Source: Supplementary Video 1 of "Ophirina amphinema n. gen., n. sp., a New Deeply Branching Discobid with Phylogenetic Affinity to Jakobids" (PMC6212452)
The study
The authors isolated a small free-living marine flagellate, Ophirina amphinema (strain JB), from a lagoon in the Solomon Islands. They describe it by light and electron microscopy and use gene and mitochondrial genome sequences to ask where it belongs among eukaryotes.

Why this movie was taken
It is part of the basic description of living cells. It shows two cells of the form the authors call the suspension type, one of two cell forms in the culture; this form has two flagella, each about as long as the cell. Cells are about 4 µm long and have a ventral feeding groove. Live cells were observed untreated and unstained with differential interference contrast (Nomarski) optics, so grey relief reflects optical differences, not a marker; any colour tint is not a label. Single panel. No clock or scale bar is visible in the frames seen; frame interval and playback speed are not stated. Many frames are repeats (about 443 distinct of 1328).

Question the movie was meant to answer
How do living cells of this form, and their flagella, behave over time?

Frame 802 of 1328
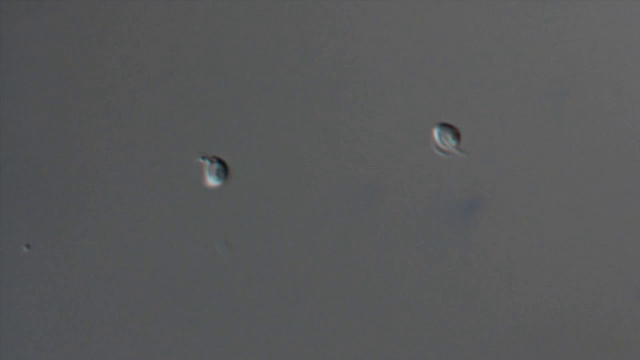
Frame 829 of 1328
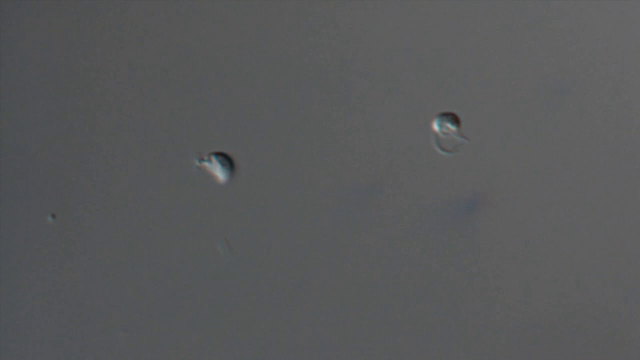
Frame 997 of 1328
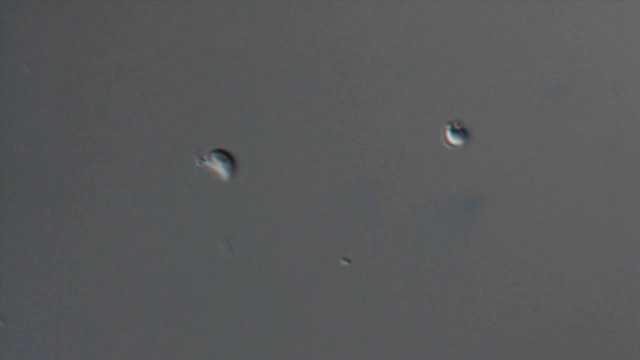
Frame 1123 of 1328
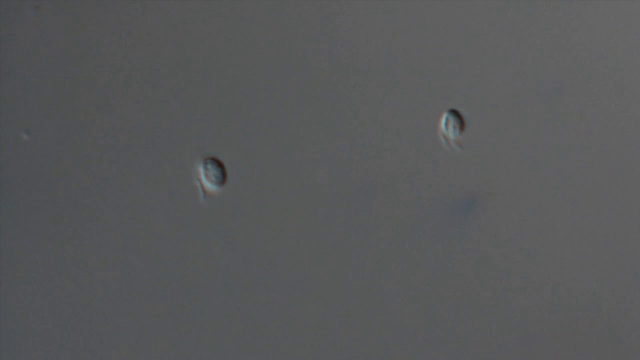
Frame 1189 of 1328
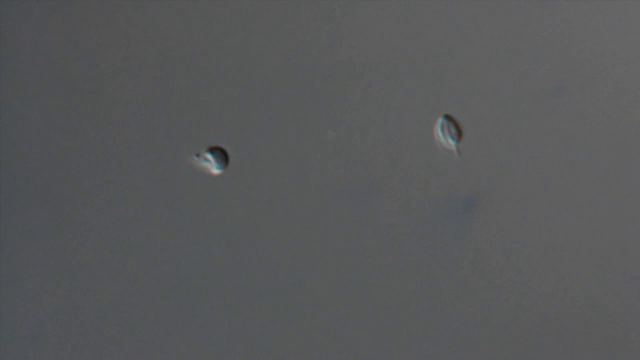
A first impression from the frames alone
A whole flagellar loop, not only its tip, stays in place while the body hops off it. At 829, 872, 910 and 1251 the body is displaced by a quarter to two-thirds of its length, and a wide curved flagellum lies where the body had been while a second thread projects elsewhere. The loop looks similar from hop to hop. If the flagellum joined the moving body and were held only at its tip, its curve should straighten as the body leaves, as it does in the larger out-of-focus excursions. A persistent loop suggests contact along part of its length, or slack that is paid out. This would be a flexible flagellar hold in a form named for being suspended. Which flagellum forms the loop is inferred.

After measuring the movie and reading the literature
A curved flagellum mostly stays while cell hops
In two filmed cells of a tiny marine flagellate, one curved flagellum mostly stays near its place while the cell body hops away, which suggests, but does not prove, that this flagellum is holding on to something.

The test that would settle this, imaging contact with a surface or filming the same form far from one, cannot be made from these files. What follows is motion seen, and a tether inferred.

Ophirina amphinema has a suspension form said to hang in the water and flip with a jumping motion. In the right-hand cell, 23 images between frames 640 and 1320 show the body clearly displaced upward. A curved loop lies off the body in 19; in the other 4 only straight threads are seen. The loop's rim is usually visible beside the resting body, so it is not a ghost. The other cell does not move with these hops, so they are not a jolt of the stage.

In 7 of 8 measured rest-to-hop pairs the loop edge moved less than 1.5 pixels in the body's direction while the body moved 4-10 pixels along that axis; in the eighth it followed over half way. The left-hand cell has a similar loop: in matching position at frames 64 and 589 with the body 10 pixels apart, but shifted by 5-7 pixels in earlier images. So 2 of 2 cells show it, neither perfectly.

The stronger claim, that the whole loop stays put, is only partly right. Between frames 910 and 913 the body moved 12.7 pixels, the body-side arc about 9 and the lower arc 6. The resting edge also lies slightly further in after hops. Loop radius rises with separation in the clean fits (rho 0.76, n = 12), but not significantly when poor fits are kept (rho 0.45, n = 17). A curved flagellum held near its far end, with slack, fits these facts better than contact along its length.

Identity is inferred from Figure 1, where the anterior flagellum of this form is a semicircle. Attachment is inferred because free particles drift tens of pixels while the cells stay in the neighbourhood, although the right cell wanders too. What drives the hop is untested.

The paper reports the jumping, near-stationary habit and curved flagellum, but I found no mention of attachment. Attachment by the anterior flagellum is already known in feeding forms of related jakobids (PMC4649034) and flagellar attachment is common in foraging flagellates. PMC11145212 could not be opened. This is a new case of a known kind, from one movie and two cells, that modestly qualifies the description of a cell simply suspended in water.

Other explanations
1. Contact along much of the length (the first reader's preferred option), about 20%. For: left-cell loop near the same place at 64 and 589. Against: arc moves 6-9 px of 12.7 at 910-913, loop lost or straight in 4 of 23, radius trend.
2. Free cell with the loop left behind by drag, about 10%. For: the paper says suspended in the water column; the loop partly follows the body. Against: nearby particles drift off while cells stay in the neighbourhood.
3. Ghost, frame blending or stage jolt, under 3%. Against: loop visible at rest and outside the body; the other cell does not move with the hops.
4. Posterior flagellum, mucus strand or debris, a few per cent. Against: Fig 1 shape and a separate thread at the other end.

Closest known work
Nearest: PMC4649034 (opened). Feeding, grooved cells of the jakobids Stygiella adhaerens and S. cryptica very often adhere by the anterior or posterior flagellum, and Velundella nauta mainly by the anterior; swimming cells usually do not attach. Same: flagellar hold in the grooved form of relatives. Left as new: a movie of one Ophirina strain (2 cells) in which the curved flagellum stays mostly behind as the body hops; I found no such detail in the passages read.
PMC12423646 (opened): review, flagellates attach while foraging, some by a flagellum.
PMC4772810 (opened): Moramonas, swimming; no attachment in passages read.
PMC11145212: requested but not openly available, so it may hold closer data.
PMC6212452: source, opened.

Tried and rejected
A blue blotch used as landmark sits at a similar place in both movies, so is probably in the optics and says nothing about the specimen. Rod tracking as a drift control gave low scores in most frames; slow stage drift is therefore not excluded by it. The first centroid-based hop list was mixed with body rolling and was replaced by the dark-cap count. Fixed-centre radii were replaced by paired shifts and circle fits. Five poor fits (700, 892, 1246, 1252, 1276) were dropped after inspection; without dropping them the trend is not significant. Radii are not corrected for tilt. Later rest-to-hop pairs (after 937) were not measured because the script stopped at 943.

